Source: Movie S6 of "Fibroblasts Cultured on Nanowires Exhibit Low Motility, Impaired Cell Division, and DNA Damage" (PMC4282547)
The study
The authors culture L929 mouse fibroblasts on gallium phosphide (GaP) substrates carrying randomly placed vertical nanowires (80 nm gold seed particles, about 1 wire per µm²) of three lengths, and compare them with cells on flat polystyrene and flat GaP, to test how nanowires affect cell behaviour.

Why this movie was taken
It is a close-up view of cell division on the long nanowires (6.7 µm). Cells were seeded about 24 h before imaging. Imaging is label-free phase holographic microscopy (633 nm laser, 37 °C); there is no fluorescent marker. The signal relates to cell thickness, so brighter should mean thicker, but no intensity scale is visible in this cropped view. Single panel. White, yellow and red open arrowheads point out individual cells; small green marks on some cells are not explained. The methods give 1 min capture intervals, but no clock is printed and the interval between the 427 movie frames is not stated; they may be subsampled. Scale bar 50 µm.

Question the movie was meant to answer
How do individual fibroblasts on long nanowires behave over time, in shape, position and division?

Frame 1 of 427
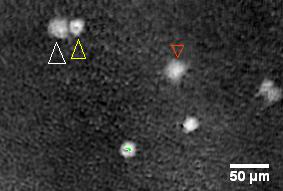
L929 fibroblasts are adherent cells: on a flat surface they normally spread by pushing out actin-driven protrusions, anchor through integrin adhesions and crawl by pulling on those anchors. To divide, they usually loosen these contacts, round up, and pinch in two with an actomyosin ring before the daughters respread. Here each cell rests on a bed of 6.7 µm nanowires at about one per µm², so a cell 20 µm across would cover roughly 300 wires. Whether it lies on the tips or sinks between them cannot be seen at this resolution. The movie tests whether such a cell can still spread, move and complete division.

About a day after seeding, the cells are sparse and poorly spread. Most are compact, about 20–28 µm across, with no long processes; only the cell at the far right has an irregular outline and a short projection. The white- and yellow-arrowhead cells touch, but one frame cannot show whether they are sisters or neighbours. The smaller, brighter cells, including the one below the red-arrowhead cell, are probably thicker. Rounding could mean mitosis, but weak adhesion to the wires or poor health would look similar, so roundness alone does not identify a dividing cell.

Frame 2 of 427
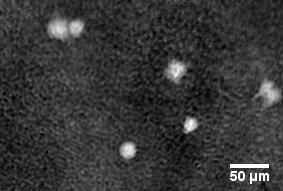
The cells did not visibly move, spread or divide over this single interval. All of them hold their positions, and the touching pair stays in contact with no change in the gap between them. The clock of the paper's wider movie of this same field (Movie S5) puts these frames about 3.5 min apart. Fibroblasts usually crawl a micrometre or less per minute, so at most a few micrometres would be expected, close to the blur here; stillness does not yet mean the wires are holding them in place.

The far-right cell keeps its thin projection toward the open substrate, so that process is stable over this interval, and is probably a protrusion or retraction fibre attached to the wires. The small, thick cell below the red-arrowhead cell also has a slight bump on one side in both frames, so it is not perfectly smooth; a bleb or a small adhesion point could explain it. Brightness differences within cells are no larger than the noise and say nothing firm about thickness.

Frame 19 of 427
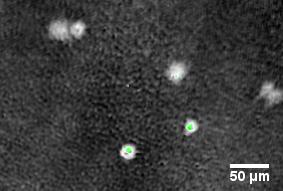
The far-right object is two cells pressed together, and the upper one is the only cell clearly remodelling its shape. A dark cleft separates the two bodies by about frames 6–14, with no progressive furrowing, so they are neighbours or already-separated sisters. The upper cell's short projection thickens and lengthens to roughly 20 µm by frame 10, then looks shorter and fainter at frame 19. This is probably an actin-driven protrusion that found wires to hold. Contrast is weaker in frame 19, so the fading does not prove that the cell withdrew it.

The other cells neither crawl nor divide: they shift together by only about 2 µm, which is stage drift. The small cell below the red-arrowhead cell keeps its side bump, favouring a lasting attachment over a short-lived bleb. Marks flicker on and off in the two most compact cells. They correspond to the top of the thickness scale, about 10 µm in the wider movie of this field (Movie S5), so they flag the tallest cells, not a division event.

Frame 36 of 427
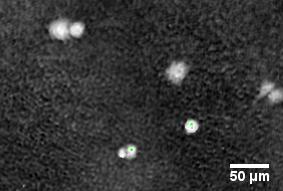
The lowest cell probably divides: it stays a tight sphere about 20 µm across through frame 30, is indented at frame 31 and is two touching bodies by frame 32, so cleavage takes only about 7 min. In a typical division, an actomyosin ring constricts the rounded cell once the chromosomes have separated, so here the wires would not be blocking furrowing. The bodies, still pressed together at frame 36, are unequal, about 11 and 15 µm. This could mean uneven cleavage from an off-centre spindle or a tilted division axis, but without a DNA marker a very large bleb or a dying cell fragmenting remains possible. Respreading of both bodies would support division.

The small cell below the red-arrowhead cell almost loses its side bump and becomes rounder by frame 36, probably releasing an attachment, so the bump was not permanent. The two far-right cells stand apart more clearly, one rounding while the other keeps its thin projection, which is visible again at frames 25–36, so it was not lost at frame 19. The touching pair and red-arrowhead cell stay put.

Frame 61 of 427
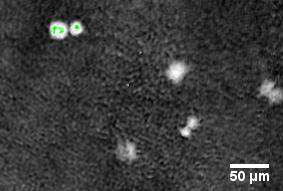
The small cell below the red-arrowhead cell divides, in the clearest sequence so far: its sphere is two-lobed by frame 40, has a clear waist by frame 42 and becomes two similar bodies, about 14 µm each, joined by a narrow neck at frame 53. An actomyosin ring probably drives this constriction, so the shrinking bump before frame 36 fits pre-mitotic detachment. Both bodies then dim, consistent with daughters flattening and re-gripping the wires; the neck may be a midbody bridge or simple contact.

The lowest cell's two bodies press together and dim until no cleft shows at frames 48–53, but by frame 60 the patch again has a thicker and a thinner half with a dip between them. They are probably two daughters that flattened side by side, which supports division; a lobed single cell from a regressed furrow remains possible.

The touching pair rounds up: both cells become brighter, the larger shrinks from about 27 to 23 µm, and a gap opens. Near-synchronous mitotic entry, perhaps as sisters, is plausible, but neither has cleaved. The red-arrowhead cell is unchanged.

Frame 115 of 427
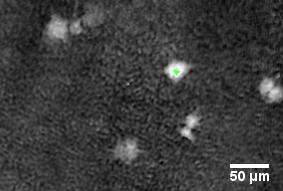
Both cells of the touching pair pass through mitosis, with opposite outcomes. The larger opens a notch on one side by frame 64 and breaks into at least three unequal lobes by frame 66, within about 10 min. The lobes then flatten and draw together from about frame 70, and by frame 88 they respread as one ragged cell about 28 µm across. It probably attempted multipolar cleavage and its furrows regressed, leaving a multinucleate cell. Violent mitotic blebbing or overlapping daughters could look similar without a DNA marker.

The smaller cell elongates from frame 73 and is two bodies by frame 85; its shape between is partly unreliable because the thickness reconstruction fails briefly, blanking the cell at frame 72. One daughter stays compact beside the larger cell, while the other moves away, then dims and broadens to nearly 30 µm by frame 115, consistent with flattening. The wires therefore do not prevent every cell from cleaving, separating or spreading.

The lowest patch keeps a thicker and a thinner half with a dip between them, as expected of two flattened daughters side by side. The daughters below the red-arrowhead cell remain in contact, the lower one extending a short process. The red-arrowhead cell's centre reaches the top of the thickness scale repeatedly from frame 82, but only in flickers, so thickening before mitosis is possible but unproven.

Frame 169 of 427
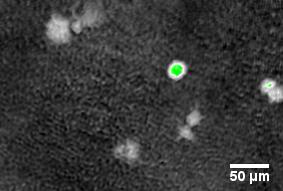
The red-arrowhead cell is probably entering mitosis. It still has pointed corners, likely attachments to the wires, through about frame 142. It then pulls them in, and by frame 160 is a smooth sphere about 25 µm across. Its centre touches the top of the thickness scale only in flickers until frame 132, then thickens lastingly from about frame 142 and steeply between frames 157 and 165, so the cell becomes taller over about an hour as it rounds. In other animal cells, adhesion loss, cortical myosin tension and osmotic swelling drive this rounding. No furrow is visible, and detachment without mitosis remains possible. The upper far-right cell also rounds and thickens late, pressed against its neighbour.

The daughters below the red-arrowhead cell ease apart by about 4 µm between centres, and the lower one loses its process, so they are barely crawling. The large cell of the former touching pair stays whole, supporting furrow regression, while the flattened daughter stays beside its compact sister.

The lowest patch stays dim and two-lobed as it broadens to about 40 µm, consistent with two daughters spreading side by side; one lobed cell remains possible.

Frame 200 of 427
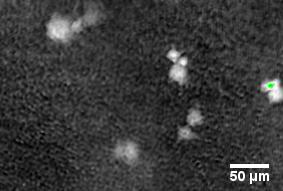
The red-arrowhead cell leaves mitosis by splitting into three instead of two. Its smooth sphere becomes three-lobed within about five frames, and the lobes then pull apart more slowly into touching bodies of about 24, 17 and 12 µm by frame 200. The most likely cause is a multipolar spindle, which would set up more than one actomyosin furrow and share chromosomes unevenly. This also settles the earlier doubt about detachment without mitosis in favour of division. The larger cell of the former touching pair made three lobes that merged, whereas these have stayed distinct so far, though thin bridges or later fusion cannot be excluded. The largest body dims first, consistent with early flattening, while the smallest remains thick until about frame 190. Blebbing or fragmentation by cell death is less likely but possible.

The upper far-right cell thickens further, then widens and becomes irregular from frame 195, perhaps starting anaphase or cleavage. The daughters below the red-arrowhead cell stay nearly in place; the lower one re-extends a short process. The other cells do not change clearly.

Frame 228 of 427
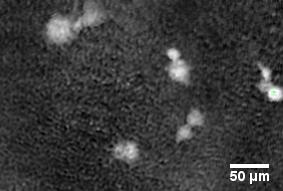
The upper far-right cell cleaves into two, so its earlier thickening and widening was mitosis. Its rounded mass elongates by frame 209, gains a waist by frame 214 and resolves into two touching bodies by frame 219, probably through actomyosin furrowing. The lower body dims and broadens, consistent with flattening. The upper stays thicker, narrows and by frame 228 sends out a process about 10 µm long, probably gripping wires. Their neighbour becomes round and thick from about frame 212, possibly entering mitosis itself.

The red-arrowhead cell's smallest body loses height and settles against the largest by frame 214, so the three-way split becomes hard to see. A shallow dip still separates the two at frame 228, which fits a third daughter flattening between its sisters. A regressed furrow leaving one multinucleate cell of about 28 µm could look similar without a membrane marker.

The daughters below extend and lose short processes without crawling, suggesting they probe the wires but gain little traction. The other cells hold position.

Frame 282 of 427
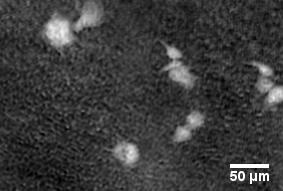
The far-right neighbour completes its mitotic rounding and cleaves, bearing out the earlier suspicion. It stays a tight sphere for about 3 h, becomes very thick at frame 264, and is two clearly separate bodies by frame 270, so furrowing takes minutes after a long rounded phase. By frame 276 the bodies are one broader, dimmer mass, and by frame 282 a faint sheet reaches out from it. They are probably either flattening daughters pressed together or a cell whose furrow has regressed; the image edge cuts off part of them.

The products of earlier divisions are now gripping the wires. The upper daughter beside it lengthens its process to about 16 µm and swings it away from its sister. In the red-arrowhead group the smallest body, lying between the other two, grows a side process from frame 237 and is set off from the largest by a dark crease at frame 282, so it probably survives as a third, flattened daughter. The uppermost body sends out a thin process by frame 273. These are probably actin-driven protrusions, yet no cell crawls far.

In the upper-left group, the compact sister now looks like a tapered tail of the flattened cell, so their separation is less certain than I reported. The lowest pair gains height on one side, leaving the other as a thinner crescent.

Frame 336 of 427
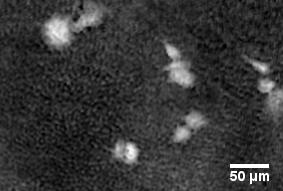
The cell that last divided, at the image edge, spreads faster and farther than any other so far. A thin sheet reaches about 45 µm from the body toward open substrate by frame 293, then shortens and broadens into a dim, ragged patch from about frame 305. This is probably an actin-driven lamella that found too few lasting adhesions on the wires, so myosin pulled part of it back while the cell stayed flat. The wider movie of this field (Movie S5) shows a single body here after the cleavage, so the two daughters either overlap completely or have rejoined through a regressed furrow.

The adjacent lower daughter instead becomes compact and thicker from about frame 300, so its earlier flattening was reversible. Its sister keeps its long process and stays spindle-shaped.

The lowest pair's cleft sharpens as the right body becomes thicker, reinforcing the reading of two daughters. In the red-arrowhead group, the middle body shortens its side process; the other cells hold position without crawling.

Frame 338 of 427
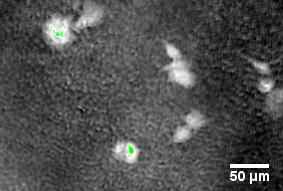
No cell visibly moves, spreads or divides over these two frames, so the daughters remain held where they settled. The spindle-shaped daughter at the far right keeps its long process, the middle body of the red-arrowhead group keeps its side process, and the sheet at the image edge stays flat. Adhesions probably persist on the wires, although two frames are too short to reveal slow crawling.

The right body of the lowest pair is the one candidate for change. It begins to saturate at its centre at frame 337, before the background shifts, so it may be thickening as it rounds, perhaps toward another mitosis or through loss of grip. The larger saturation at frame 338, there and in the large upper-left cell, coincides with an uneven rise in background, so it cannot be read as sudden growth in height. This also weakens my earlier use of saturated centres alone as a measure of thickness.

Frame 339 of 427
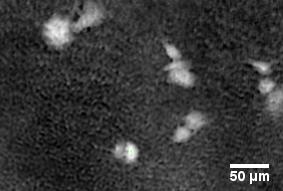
None of the cells moves, spreads or divides over this single interval. The spindle-shaped daughter keeps its process, the red-arrowhead products stay in contact, and the edge cell remains a broad, dim patch, so the attachments and outlines on the wires persist at this timescale.

The useful evidence comes from the background returning to an even level. The large upper-left cell loses its saturated centre completely while its outline stays the same, confirming that its apparent thickening at frame 338 was an imaging effect. The right body of the lowest pair still saturates faintly at its centre and is the brightest in the field, as it was at frame 337. It is therefore probably the thickest, which fits a rounded cell with cortical tension and reduced adhesion. That could precede mitosis, but loss of grip or poor health would look the same, and no furrow is visible.

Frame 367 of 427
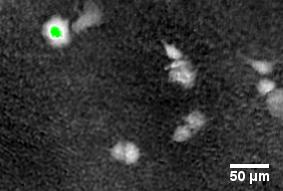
The large upper-left cell is probably entering mitosis again. Its centre begins to saturate in small spots by frame 353, then between frames 362 and 367 fills with one solid patch as the outline becomes smaller and smoother and a narrow gap opens toward its flattened neighbour. Most other cells do not brighten with it, so unlike at frame 338 this looks like real thickening. Slow, then fast rounding fits adhesion release followed by rising cortical myosin tension and swelling. This is the cell whose three lobes merged earlier. If that left it multinucleate, the failed division did not stop its cycle, and extra centrosomes could make its next spindle multipolar too. No furrow is visible, and detachment alone remains possible.

The right body of the lowest pair loses its saturation after frame 353 while the pair broadens slightly, so I was probably wrong to suspect mitosis there; partial respreading fits better. The other cells stay attached without crawling.

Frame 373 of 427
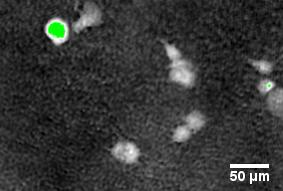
The large upper-left cell completes most of its mitotic rounding. Through frame 370 it changes little, then by frame 371 it abruptly contracts, and by frame 373 it is a smooth body about 30 µm across instead of 35. Its saturated core widens from roughly 14 to 25 µm while the outline shrinks, which fits the same material being drawn up into a taller sphere as cortical myosin tension rises and the wires lose their hold. A small bump at its lower edge may be a last attachment or a bleb. There is still no furrow, so metaphase is likely but unproven.

The compact lower daughter at the far right gains a small bright spot from frame 371, too local and unsteady to call rounding.

In the red-arrowhead group, the middle body draws in its side process after about frame 368, so that grip was reversible, while the uppermost body keeps its own process. The lowest pair's cleft becomes shallower without disappearing, which fits two daughters pressing closer together.

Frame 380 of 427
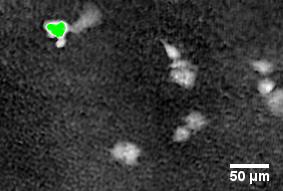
The large upper-left cell is probably leaving metaphase and starting to cleave along more than one plane. Its saturated core is round at frame 373 but three-cornered by frame 379, and by frame 380 the cell is lobed, with a body about 11 µm across pinching off its lower side. Reshaping is slow until frame 378, then abrupt, as expected when actomyosin furrows cut in after anaphase. The lower bump sharpens steadily before becoming this body, so it was neither just a last attachment nor a brief bleb.

This same cell's earlier three lobes merged. A second lobed exit from mitosis fits a multinucleate cell with extra centrosomes building a multipolar spindle, though violent polar blebbing or fragmentation remains possible, and these lobes could also fuse again.

The compact daughter at the far right loses its small bright spot by frame 374, so that was not rounding. The other cells stay attached and uncrawling; their dimming at frame 380 accompanies an uneven background.

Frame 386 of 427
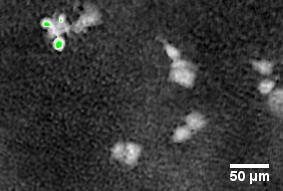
The large upper-left cell cleaves along several planes at once, which strongly supports multipolar division. A notch cuts into its upper side at frame 381, and by frame 384 the single thick mass has become three thick lobes around a thin centre. Little changes after that, so the partitioning is abrupt. A multipolar spindle would specify several actomyosin furrows, each squeezing cytoplasm outward. The lower body grows from about 11 to 15 µm and thickens sharply as the centre thins, so it probably fills with cytoplasm from the centre, then rounds up on a narrow neck. The lobes are unequal, and the centre still seems to link them, so cytokinesis is incomplete and they could merge as this cell's earlier lobes did. Violent blebbing or apoptotic fragmentation remains possible.

The lowest pair's cleft deepens again from about frame 383, as expected of two touching daughters. The remaining cells stay attached without crawling.

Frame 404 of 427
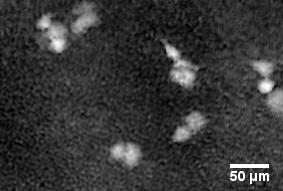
The large upper-left cell is leaving its multipolar division, and its partitions are partly collapsing. The three lobes lose their extreme thickness in turn: the smallest upper one by frame 392, the left one by frame 395 and the lower one by frame 398. As they flatten, the centre fills out, and the lower body's narrow neck widens within about 10 min between frames 395 and 398. Cytoplasm probably flows back as cortical tension falls and at least one furrow regresses, echoing this cell's first failed cleavage. The upper lobe thins and fades beside the flattened neighbour at frames 395–396, so whether it rejoins the centre, merges with the neighbour or is hidden by it cannot be told. The left body stays set off by a constriction, so one cut may hold, though overlapping daughters could also look merged. A faint skirt beside the lower body at frame 404 suggests early respreading. Orderly flattening makes apoptotic fragmentation less likely.

The flattened neighbour is now clearly separated from this cell by a gap. The compact daughter at the far right becomes rounder and brighter from frame 395, perhaps losing grip or nearing mitosis. The other cells stay in place without crawling.

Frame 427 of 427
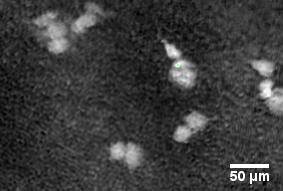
The compact daughter at the far right probably divides again. It thickens as a sphere about 20 µm across until its centre reaches the top of the thickness scale at frame 412, elongates at frame 415 and abruptly becomes two thick lobes beside a paler one at frame 416. The lobes shift and press together by about frame 421, then a waist shows between two bodies, about 25 µm end to end, at frame 427. Actomyosin furrowing after mitotic rounding is the likeliest cause, but the moving lobes also suit violent blebbing or death. Frames are about 3.5 min apart by the clock of the wider movie of this field, so it was born only about 12 h earlier, near frame 219, a short cycle for a fibroblast and a reason for caution.

The large upper-left cell keeps respreading: its left body flattens into an irregular patch by frame 412 and its lower body by about frame 415. The parts stay in a constricted chain, so how many daughters result is unresolved.

In the red-arrowhead group, the middle body withdraws the process it had on its far side at frame 404, and with the largest body it forms a rounder outline still crossed by a crease; the spot at frame 427 is too brief to read. The lowest pair keeps its cleft, consistent with two daughters.

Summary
L929 fibroblasts on long nanowires still enter mitosis, but division often goes wrong and the cells hardly migrate. Before cleaving, most become rounder and thicker, as expected when adhesions loosen and cortical myosin tension rises. Furrowing then takes minutes: the clock of Movie S5, which covers the same field, puts the frames about 3.5 min apart, so this movie spans about 25 h. Division into two is clearest in the small cell below the red arrowhead (frames 40–53) and the upper far-right cell (209–219). The yellow-arrowhead cell (73–85) and the lowest cell (31–32), whose patch stays two-lobed almost throughout, probably divide too. The compact far-right daughter may divide at 416–427, though its lobes shift like blebs.

Three cells cleave abnormally or seem to undo it. The white-arrowhead cell makes at least three lobes by frame 66, merges them by 88, rounds again by 373 and becomes three-lobed by 384, with partial collapse by 404. The red-arrowhead cell forms three bodies by frame 200; the smallest then flattens between its sisters, and a crease and its own process suggest that it survives. The far-right edge cell cleaves at 268–270 but is one mass again by 276.

Products flatten and extend or withdraw processes, probably through actin protrusion and myosin contraction, but most stay touching.

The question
Cells change shape repeatedly but stay close to where they began: the group centres shift by only about 10 µm or less between frames 1 and 427. Processes extend and withdraw (237–373), and the edge cell reaches about 45 µm before shortening (293–305). Division proceeds, but two of seven starting cells split three ways and a third apparently rejoins. Movie S2 shows the contrast on flat GaP: cells are spread and polarised, the cell pattern is nearly unrecognisable after 1 h (correlation 0.16, against 0.97 on long wires in Movie S5), and the three divisions I followed each began with two daughters. This supports poor migration being linked to the wires, in one field each. The abnormal divisions are too few to attribute, and without nuclear or membrane markers, daughter number and multinucleation are unproven.

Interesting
1. The white-arrowhead cell attempts multipolar cleavage twice, about 18 h apart. Failed cytokinesis may have left extra nuclei and centrosomes that made its next spindle multipolar. Asbestos fibres cause this sequence in human cells: cytokinesis regresses, and the multinucleate cells later divide multipolarly (PMC4891019). I am fairly confident of the repeated lobing, moderately of the cause. Labelled histone and centrin, imaged through both divisions, would test this.

2. Separated bodies rejoin in the white-arrowhead and edge cells, so furrows may regress late, perhaps because weakly gripping daughters cannot pull apart or because wires obstruct the bridge. Overlap could mimic this. A membrane marker with z-stacks would show fusion, and scoring many divisions on flat GaP and wires would show whether wires matter.

3. Far-right sisters born near frame 219 diverge: one keeps a long process for much of the movie and does not divide, while the other compacts and may divide about 12 h later. Unequal inheritance or grip could explain this, but one pair is weak evidence and death is possible. Cell-cycle reporters, adhesion labels and a viability dye across many pairs would test it.

